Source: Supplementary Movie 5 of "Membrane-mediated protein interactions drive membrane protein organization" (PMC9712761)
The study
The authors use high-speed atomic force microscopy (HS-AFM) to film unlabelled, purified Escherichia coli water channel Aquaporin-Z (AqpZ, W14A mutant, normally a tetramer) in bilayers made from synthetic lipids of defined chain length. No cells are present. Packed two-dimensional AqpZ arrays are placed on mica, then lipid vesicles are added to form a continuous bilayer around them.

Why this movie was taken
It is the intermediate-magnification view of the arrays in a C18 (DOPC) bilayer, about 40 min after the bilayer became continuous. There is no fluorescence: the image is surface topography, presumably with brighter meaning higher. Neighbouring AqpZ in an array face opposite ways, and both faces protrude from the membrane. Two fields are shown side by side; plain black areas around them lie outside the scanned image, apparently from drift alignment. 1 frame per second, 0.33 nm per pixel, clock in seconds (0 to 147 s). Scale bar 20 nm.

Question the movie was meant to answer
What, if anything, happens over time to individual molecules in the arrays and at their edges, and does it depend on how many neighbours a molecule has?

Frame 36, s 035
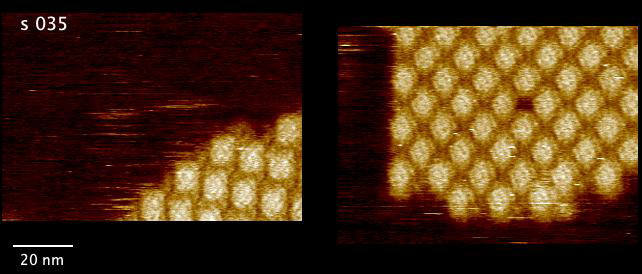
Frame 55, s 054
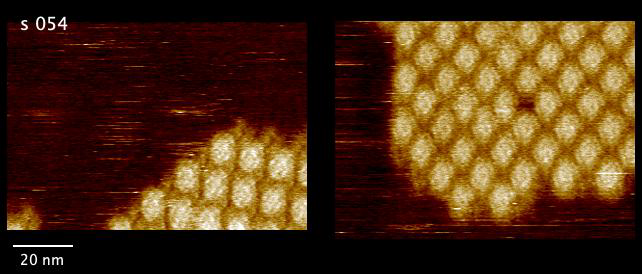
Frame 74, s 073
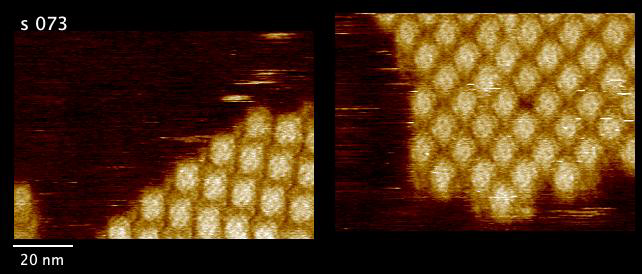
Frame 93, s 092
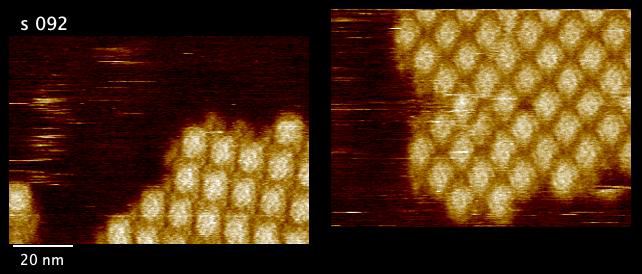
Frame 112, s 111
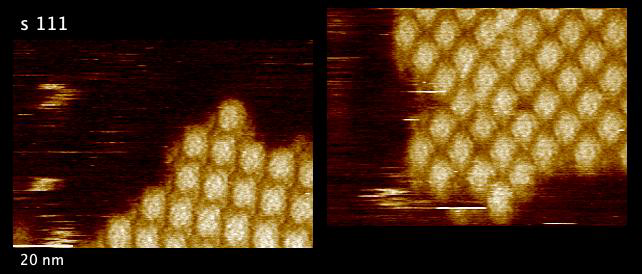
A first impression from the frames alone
An exposed edge of two-neighbour tall-facing tetramers holds for almost two minutes, so the count of tall neighbours does not fully set residence. Seen: once the ragged lobe is gone, the lower diagonal edge is the same row of tall-facing tetramers in every sampled frame from about 29 to 147 s, and transient arrivals beside it come and go. Each of these tetramers has only two nearest tall-facing neighbours, yet the notes' average for two neighbours is about 2% loss per second, which would predict several losses here. Geometry: the edge runs along the diagonal of the tall-facing lattice, so in an alternating up/down checkerboard it would be a close-packed row of alternating tetramers, each with three of its four opposite-facing partners. Inference: contacts with hard-to-see down-facing partners, or the straightness of the membrane-facing edge, may set residence, and sites with equal tall-neighbour counts are not equivalent.

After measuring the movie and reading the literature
A quiet protein edge has three-partner molecules
A straight edge of a water-channel array loses no molecule for about two minutes, most likely because each exposed molecule in it touches three oppositely facing partners, which the paper's own neighbour count already includes.

Aquaporin-Z arrays are a chequerboard in which molecules showing the tall face alternate with molecules showing the low face, each touching up to four partners of the other kind. The first reader counted only tall neighbours, and was puzzled that an edge whose tall molecules have just two of them survives almost two minutes.

The edge is real. With a lattice fitted to the tall peaks, three tall edge sites are present in 120 of 120 frames, a fourth in all 71 frames where it lies in the field, and the low sites between them are never empty. The same traces detect molecules arriving and leaving on top of the row. Its upper part is covered from about frame 87; the lower part stays exposed.

The row runs along the diagonal of the tall lattice, so exposed members have three opposite-facing partners: 410 site-seconds at three, four at two, 181 not assignable. Among tall molecules with exactly two tall neighbours, two versus three opposite partners gives 4/25 versus 1/251 losses in the left array, 4/30 versus 7/397 in the right, and 40/295 versus 20/5139 (2-s steps) in Movie 4. The split holds in 3 of 3 arrays, all in C18. It is not universal: with one tall neighbour there is no clear difference, and in the right array a fourth partner hardly helps at two tall neighbours (5/354).

Three-partner losses are mostly shared with a partner: 40 of 45 in Movie 4. Seeing none in this row has a chance of 0.03, 0.11 or 0.59 depending on whether pooled, flat-row or isolated losses set the expectation, so it is not strong evidence of extra stability. Edge straightness, mica pinning and refilling faster than a frame were not excluded. Other chain lengths, edge direction and an edge-clustered bootstrap were not tested. Cause is inferred from site classes.

The paper already works this way. Supplementary Fig. 3 combines both faces into a bond count, labels an edge molecule three-bond, and plots one staying about 215 s at three bonds, then flickering at two. The text calls three-bond events rare and leaves them out. The paradox comes from counting one face only.

What is left is quantitative. The third partner may stabilise more than the second, but the isolated losses are few and, in Movie 5, at the noise floor of fully surrounded sites. It is a lead, not a result.

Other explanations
1. Edge straightness or line tension adds to bond count: about 0.3 as an added part. For: three-partner sites in flat rows are lost less than at row ends, 4/8415 versus 41/4623 in Movie 4, 4/1052 versus 6/278 right. In the left array the gap is not established, 1/352 versus 2/283. Against: most row-end losses coincide with loss of a partner, so unzipping can explain much of it. Not separable here.

2. Loss and refilling hidden between frames: about 0.12. For: in Movie 4, 7 of 19 isolated three-partner vacancies were refilled at the next 2-s sample. Against: average refill of empty three-partner sites is slow, 27/388 per 2-s step in Movie 4, 0/145 per s right, 1/18 left. The right value may be dominated by one long-lived defect, which I did not check, and the left value is a single event. Losses shorter than a frame cannot be seen at all.

3. Tracking error, repeated frames or lattice slip: about 0.02. Consecutive frames all differ, the array stays within about 1 px, and the row above changes while the edge stays.

4. Mica pinning or a scan-direction effect at this edge: about 0.1. Not tested. The bond-count split in three arrays does not exclude it for this edge.

5. Tall-neighbour count alone sets residence: below 0.03, given the split at a fixed tall count in 3 of 3 arrays.

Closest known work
PMC9712761 (opened; the source paper, and the only paper I opened): same system, same count of opposite-facing partners, same rule that more bonds give longer dwell, and a plotted example of a long three-bond stay. Left as new: counts of three-bond losses at flat and row-end sites, and this particular edge.

Not opened, search openings only: PMC9778525 and PMC6255864 (annexin V by HS-AFM), PMC11368405 (aquaporin-0 arrays). They share 2D protein assembly; the openings report no residence by contact number.

Lead from memory, not tested: HS-AFM of bacteriorhodopsin crystal edges reporting longer trimer residence with more contacts. Searches in checks did not find an open copy.

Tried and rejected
Cross-correlation registration of the left field gave false early vacancies; replaced by the lattice fit. Using the all-partners-intact rate as the only expectation for the edge: rejected, since it leaves out shared losses; all three rates are now given. Very long three-partner runs in Movie 4 partly surround a permanent internal vacancy; leaving it out changes the three-partner raw loss only from 0.35 to 0.41%/s. Not run: other chain lengths, edge-clustered bootstrap, edge direction, Movie 6 (44 frames). Dim-site cut-offs differ between fields (55 left, 50 right) and were not varied systematically; filtering single-frame flips cuts Movie 4 three-partner losses from 105 to 45, though the two counts use slightly different site sets.

